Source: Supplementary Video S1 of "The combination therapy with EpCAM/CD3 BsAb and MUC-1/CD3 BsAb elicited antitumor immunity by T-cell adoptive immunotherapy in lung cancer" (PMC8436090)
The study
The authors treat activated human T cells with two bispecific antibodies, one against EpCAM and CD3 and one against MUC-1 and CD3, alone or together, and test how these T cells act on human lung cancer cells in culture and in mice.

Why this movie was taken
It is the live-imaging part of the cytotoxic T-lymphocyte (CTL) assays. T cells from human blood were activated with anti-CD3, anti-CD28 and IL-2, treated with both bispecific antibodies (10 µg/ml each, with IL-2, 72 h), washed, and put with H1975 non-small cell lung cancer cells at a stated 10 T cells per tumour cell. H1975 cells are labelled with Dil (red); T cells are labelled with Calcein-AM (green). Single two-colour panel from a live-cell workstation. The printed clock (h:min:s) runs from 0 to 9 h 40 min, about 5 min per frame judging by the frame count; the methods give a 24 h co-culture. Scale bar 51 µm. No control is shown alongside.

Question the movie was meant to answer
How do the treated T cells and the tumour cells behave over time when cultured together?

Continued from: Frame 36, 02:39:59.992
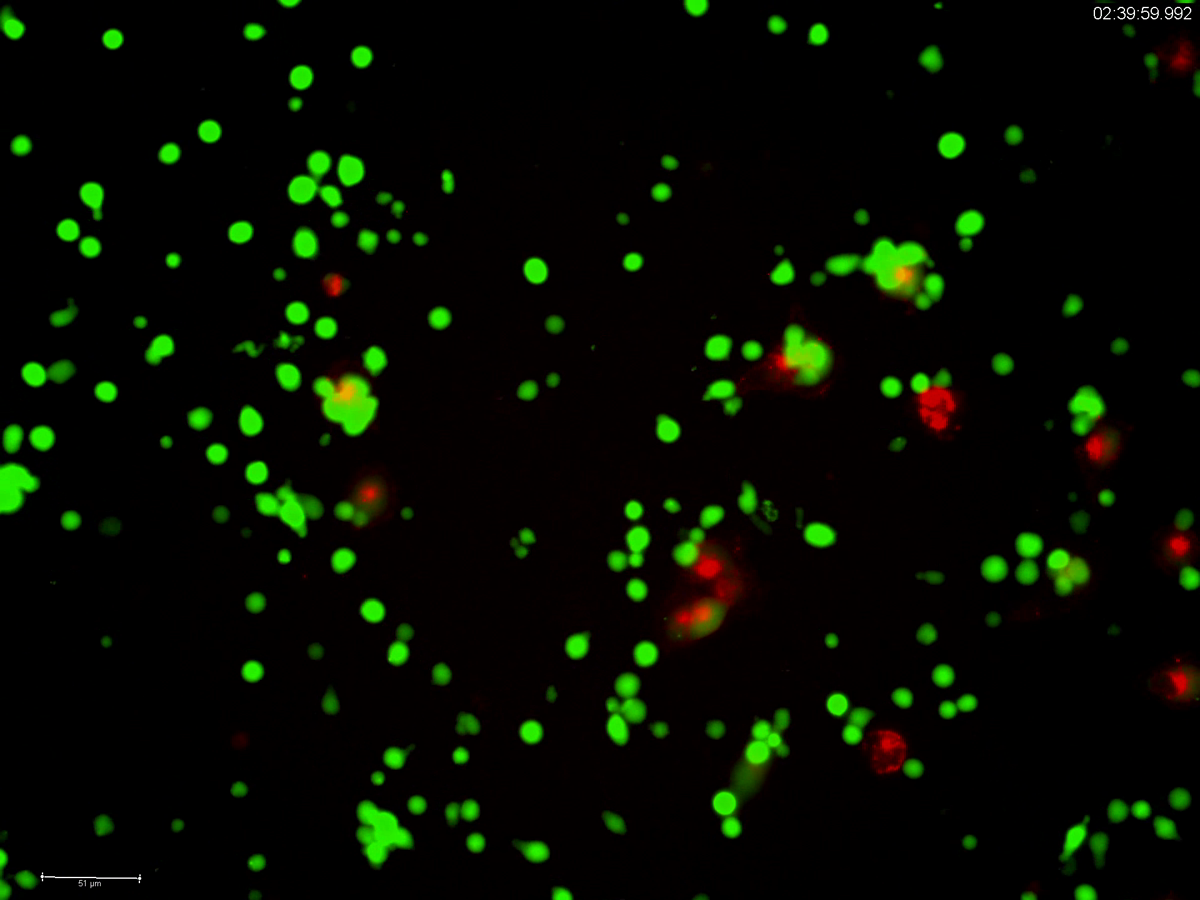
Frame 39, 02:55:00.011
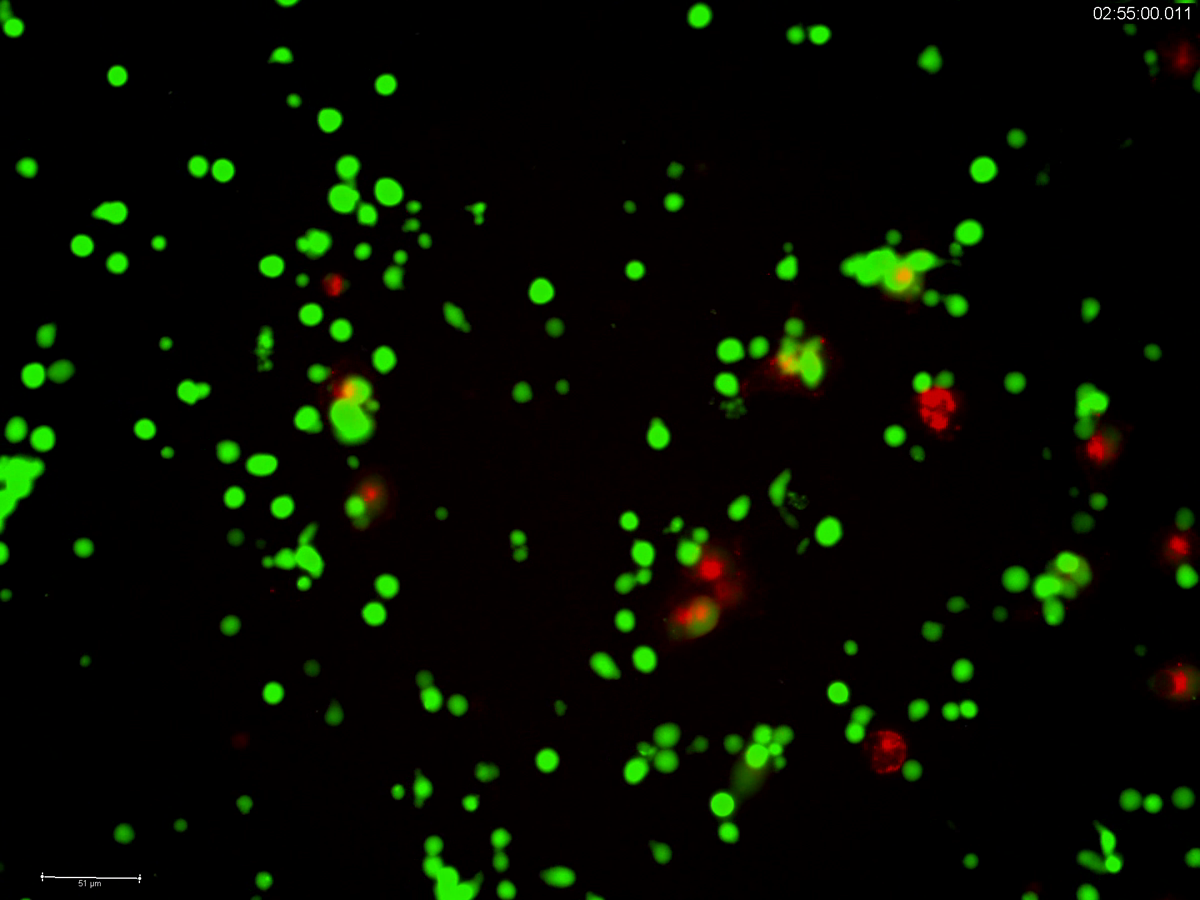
The T cells are packing together on some targets and loosening on others, with no clear new loss of an H1975 membrane barrier. Beside the left-hand target's DiI-labelled core, their lobes merge by about 2 h 50 min into a rounded mass over 20 µm across, probably tightly pressed T cells. On the spread target the mass opens into distinct cells, one overlapping the core, so most of its calcein was in T cells rather than dye inside the tumour cell. On the upper round target, the outstretched T cell rejoins the group, which then elongates along its flank.

Recruitment also continues: neighbouring T cells close in on a dim, calcein-containing body at the right, making a larger cluster, while the lower-left target-free cluster drifts on at about 3 µm/min. Beside the spread target, a small T cell apparently becomes granular, perhaps fragmenting or strongly ruffling, so T cell damage is possible too. The permeabilised remnants remain calcein-free.

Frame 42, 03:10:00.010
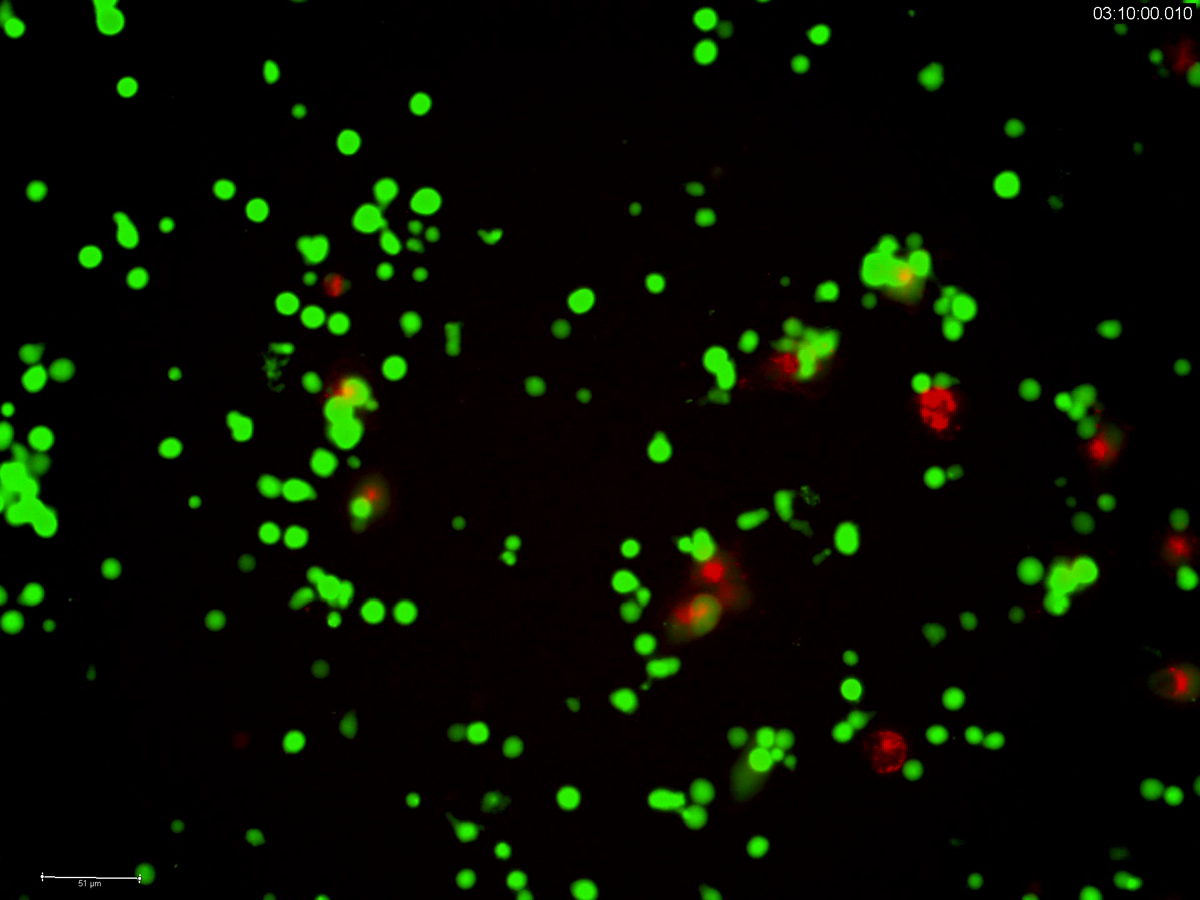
The T cells keep remodelling their contacts on several targets, and no further H1975 cell clearly loses its membrane barrier. Beside the left-hand target, the rounded mass opens into lobes by 3 h, then narrows into a stack still joined to the DiI-labelled core, supporting the view that it was pressed-together T cells. One neighbouring T cell drifts past without staying. On the upper round target the elongated group retracts into a compact cluster, and on the spread target T cells shift to one flank, exposing more of the core.

Calcein persists in the trio's lower cell, arguing against gross membrane failure there, though sublethal damage would be invisible. On the elongated dim body, T cells hold the upper end while those near the lower end have gone by 3 h 05 min.

A granular T cell above the left-hand target stretches and contracts again while neighbours drift by, so it is probably anchored; ruffling or fragmentation could explain its texture.

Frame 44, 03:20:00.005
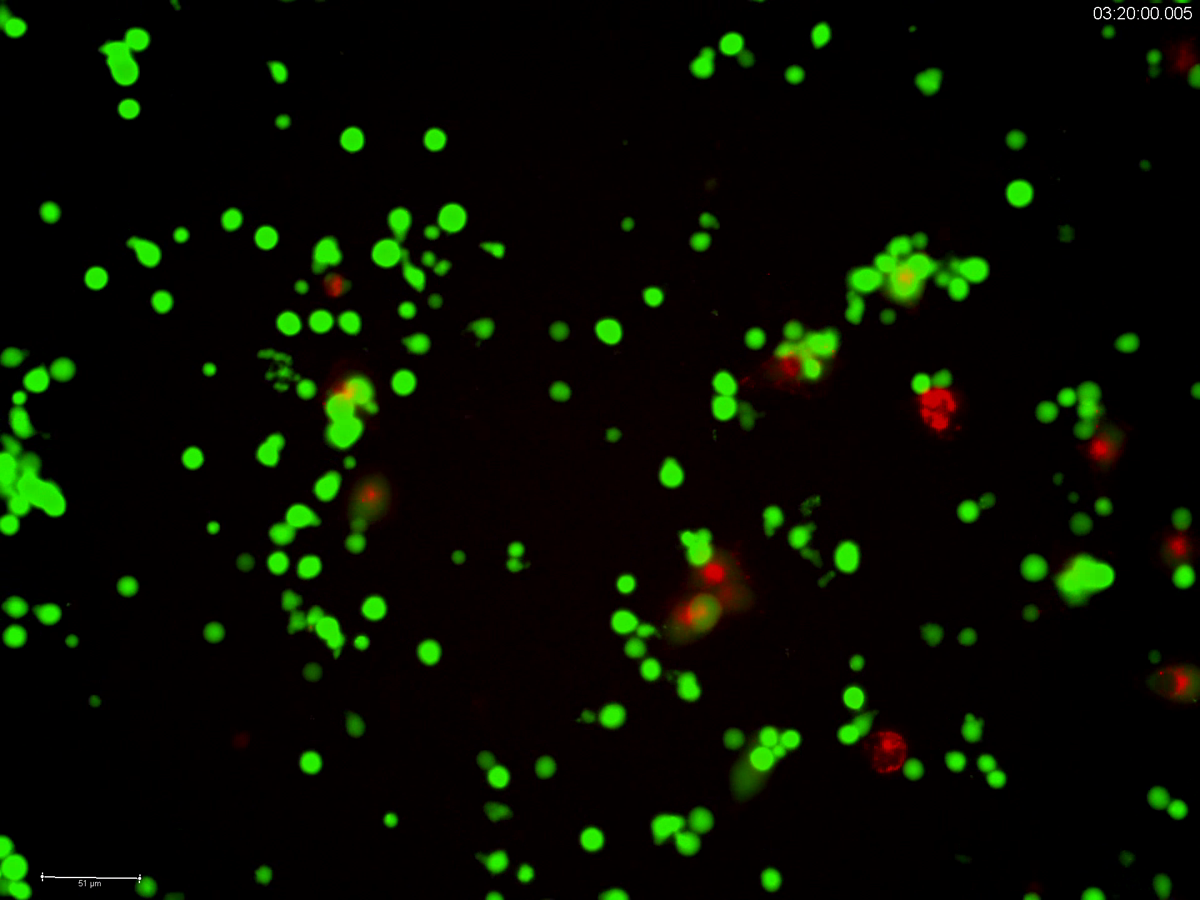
The T cells are holding some targets while releasing others, and no further H1975 cell clearly loses its membrane barrier. On the lower left H1975 cell, the overlying T cell slides to the margin by 3 h 15 min and is just off the body at 3 h 20 min. The tumour cell keeps its shape and faint calcein, so this contact ended without visible killing, though delayed or sublethal damage remains possible.

On the upper round target, the compact cluster opens around the DiI-labelled core as a nearby T cell closes in from the side. Around the dim body at the right, by contrast, distinct T cells press into one smooth mass, probably through both target and T cell–T cell adhesion. The left-hand stack barely changes.

The granular T cell above that target loses its compact upper lobe and becomes scattered calcein-positive pieces, which favours fragmentation, though a thin, strongly ruffled cell could look similar. Two T cells stay against the upper permeabilised remnant, so prolonged contact need not mean ongoing killing.

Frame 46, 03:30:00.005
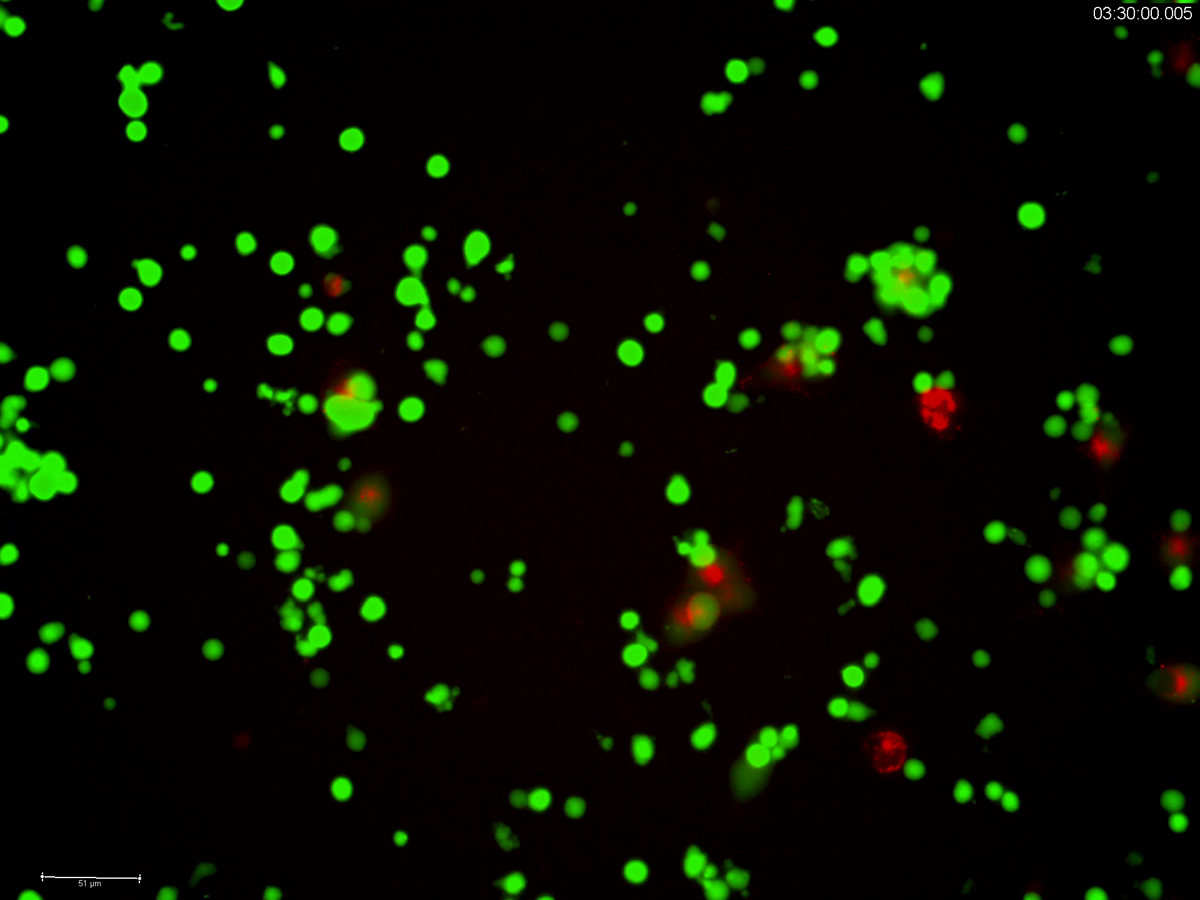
The T cells are tightening around two targets and loosening on others, with no further H1975 cell clearly losing its membrane barrier. On the upper round target, T cells strung out to either side draw in over 10 minutes and now ring the DiI-labelled core, probably adding to the contact area. On the left-hand target, two stacked lobes merge by 3 h 25 min and then spread along one side of the core like a cup.

Around the dim body at the right, the smooth mass separates into round T cells and exposes faint DiI beside them, supporting an H1975 target there and placing most of the calcein in T cells.

The pieces I read as fragmentation stay together, first bunching and then lining up, while neighbours drift by; a connected, ruffled T cell is now at least as likely. Another drifting T cell changes from smooth to lobed, perhaps ruffling or early blebbing, so its fate remains open.

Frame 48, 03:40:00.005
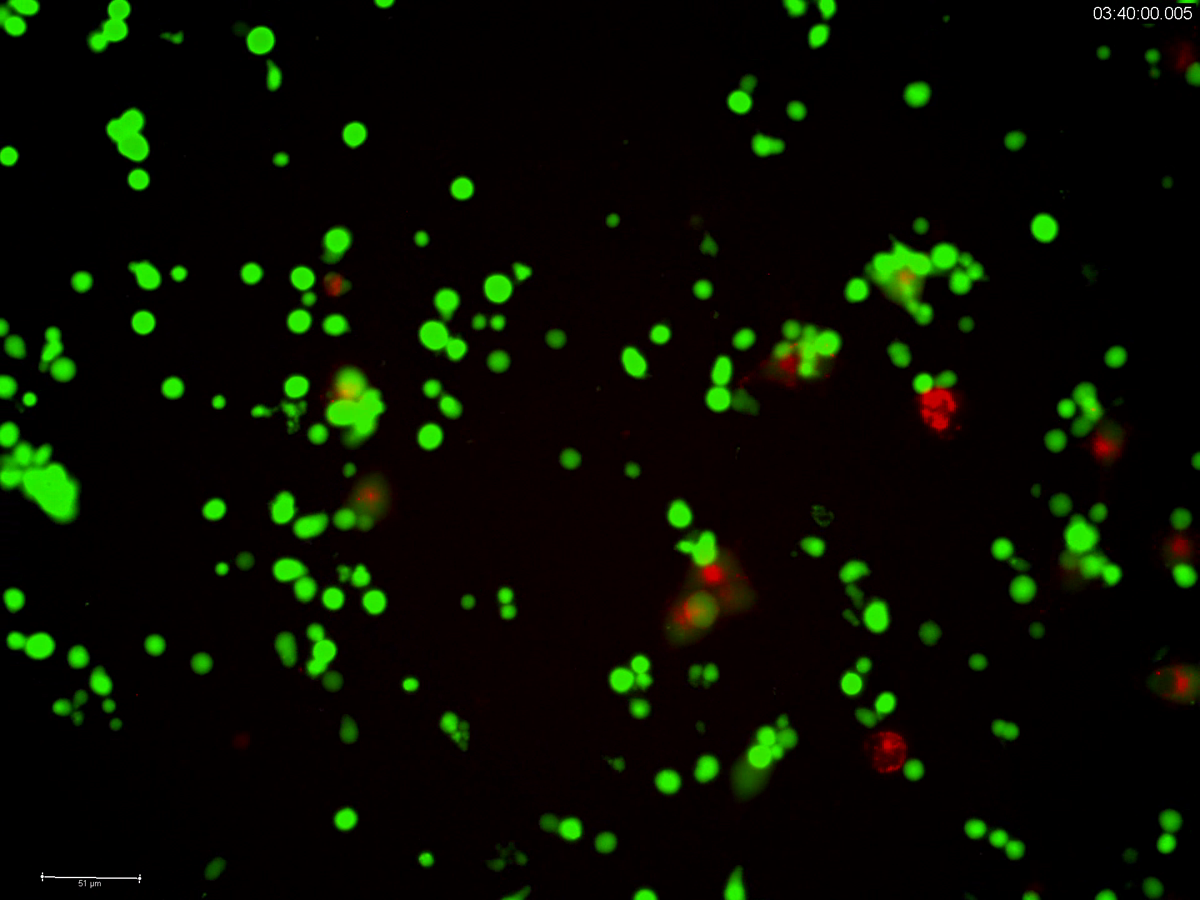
The T cells are loosening around one target and packing together elsewhere, with no further H1975 cell clearly losing its membrane barrier. Around the upper round target, the ring opens at 3 h 35 min and by 3 h 40 min leaves one side of the body largely uncovered, while T cells remain along the other flank and extend outward. Encirclement therefore does not last. The left-hand cup breaks into lobes, and the round T cells at the right-hand dim body partly merge. The target-free cluster at the left edge also packs into a smooth mass, so such compaction does not require tumour contact and cannot be read as a killing synapse.

Below the left-hand target, a drifting lobed T cell apparently turns into a smooth oval, favouring reversible ruffling there. Beyond the trio, a dim granular one becomes a hollow outline, perhaps a dying cell or a thinly spread one.

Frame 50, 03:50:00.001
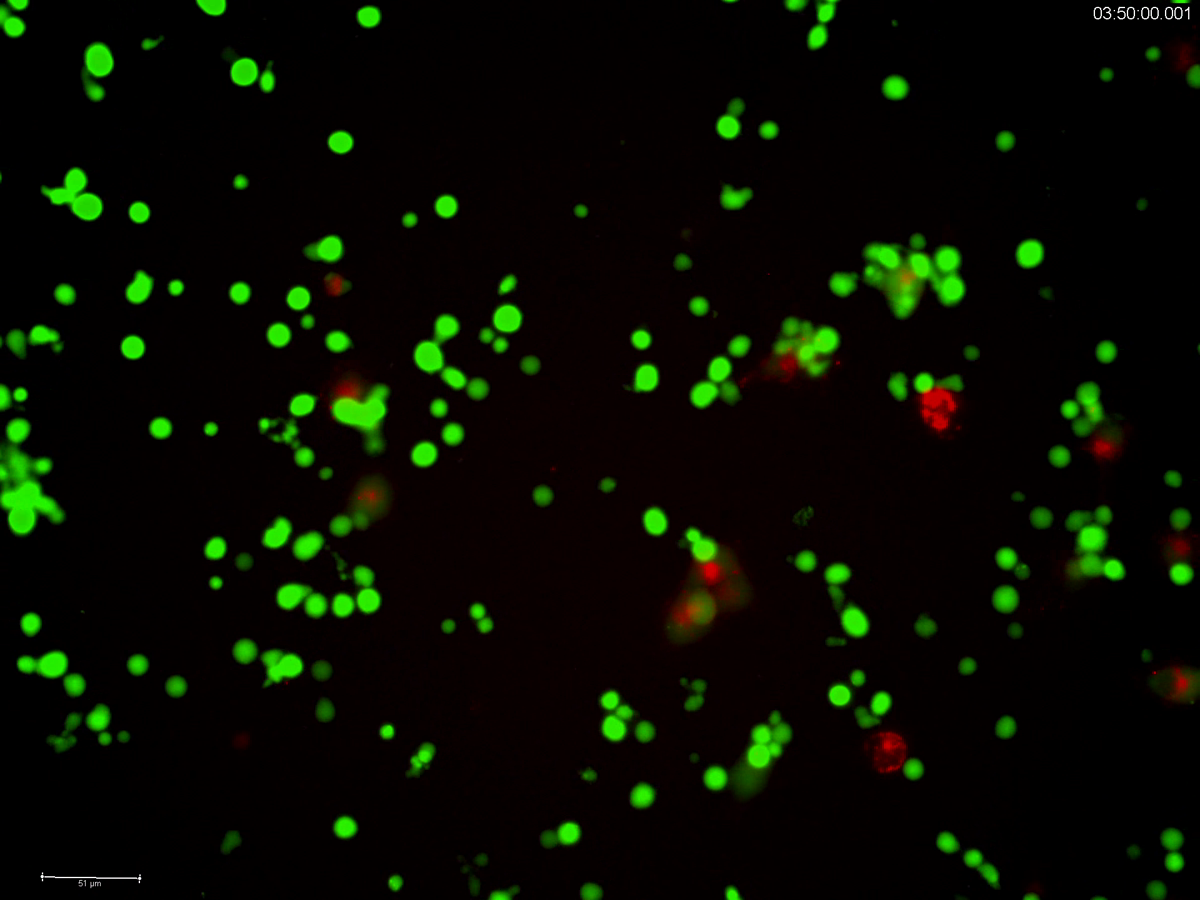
The left-hand H1975 target may have lost its membrane barrier in this interval. The soft, rounded calcein-positive body over its DiI-labelled core disappears by 3 h 45 min and has not returned by 3 h 50 min, while the core stays in place and the adjoining T cell mass does not clearly grow. Sudden leakage from the tumour cell would fit, but the body is only about T cell width, so a T cell sliding into the neighbouring pile is at least as likely. T cells still press against its lower side.

On the upper round target the outstretched T cells draw back to both flanks, so its exposed side was only briefly free. The spread target shows a thin DiI-labelled extension, perhaps a retraction fibre or a protrusion.

The shared drift of free T cells begins to turn, away from the right and toward the left side of the field. Cells that change course together are being carried rather than steering toward targets. The left-edge target-free cluster separates into distinct cells, so its packing was reversible too. The hollow outline beyond the trio drifts and fades, favouring a detached dying cell over a spread one.

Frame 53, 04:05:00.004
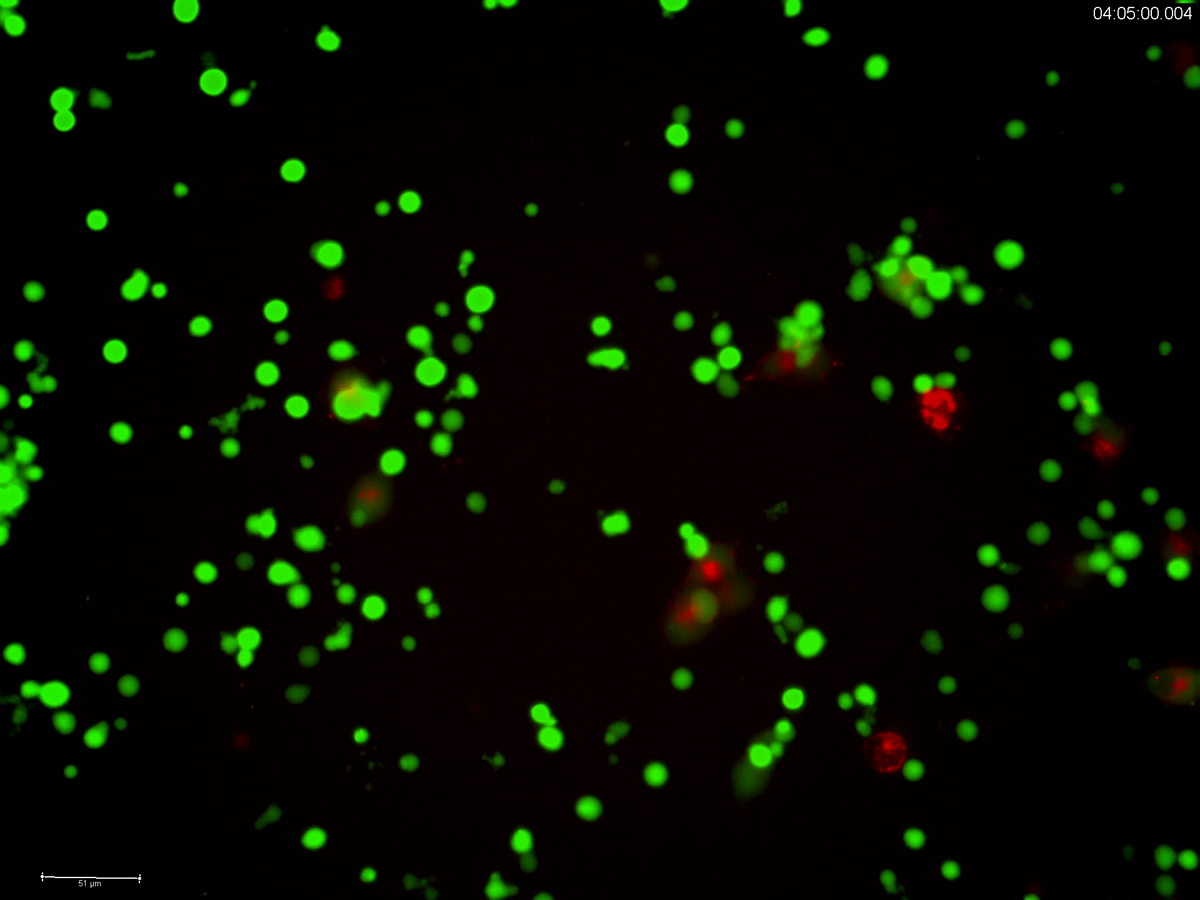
The left-hand H1975 target has probably not suffered the sudden membrane failure I proposed: by 4 h a calcein haze returns over its DiI-labelled core, and it strengthens by 4 h 05 min. A permeabilised cell should not retain dye, so overlying T cells, or dye held in a still-intact tumour cell, explain this better. The T cell pile below it first fuses into a smooth block, then grows lobes again.

On the spread target, T cells gather toward its upper edge and uncover a faintly calcein-positive body beside the core, suggesting that its membrane still holds despite hours of contact. On the upper round target they fan out sideways by 4 h, then partly draw back in. A T cell again overlaps the lower left H1975 cell from 3 h 55 min onward, so release there was not final.

Free T cells now drift leftward together at about 1–1.5 µm/min, completing the turn in the flow. The granular T cell, now a dim, branching strand, moves about 20 µm the same way, so it is probably being carried and any anchorage has weakened; its fate remains uncertain.

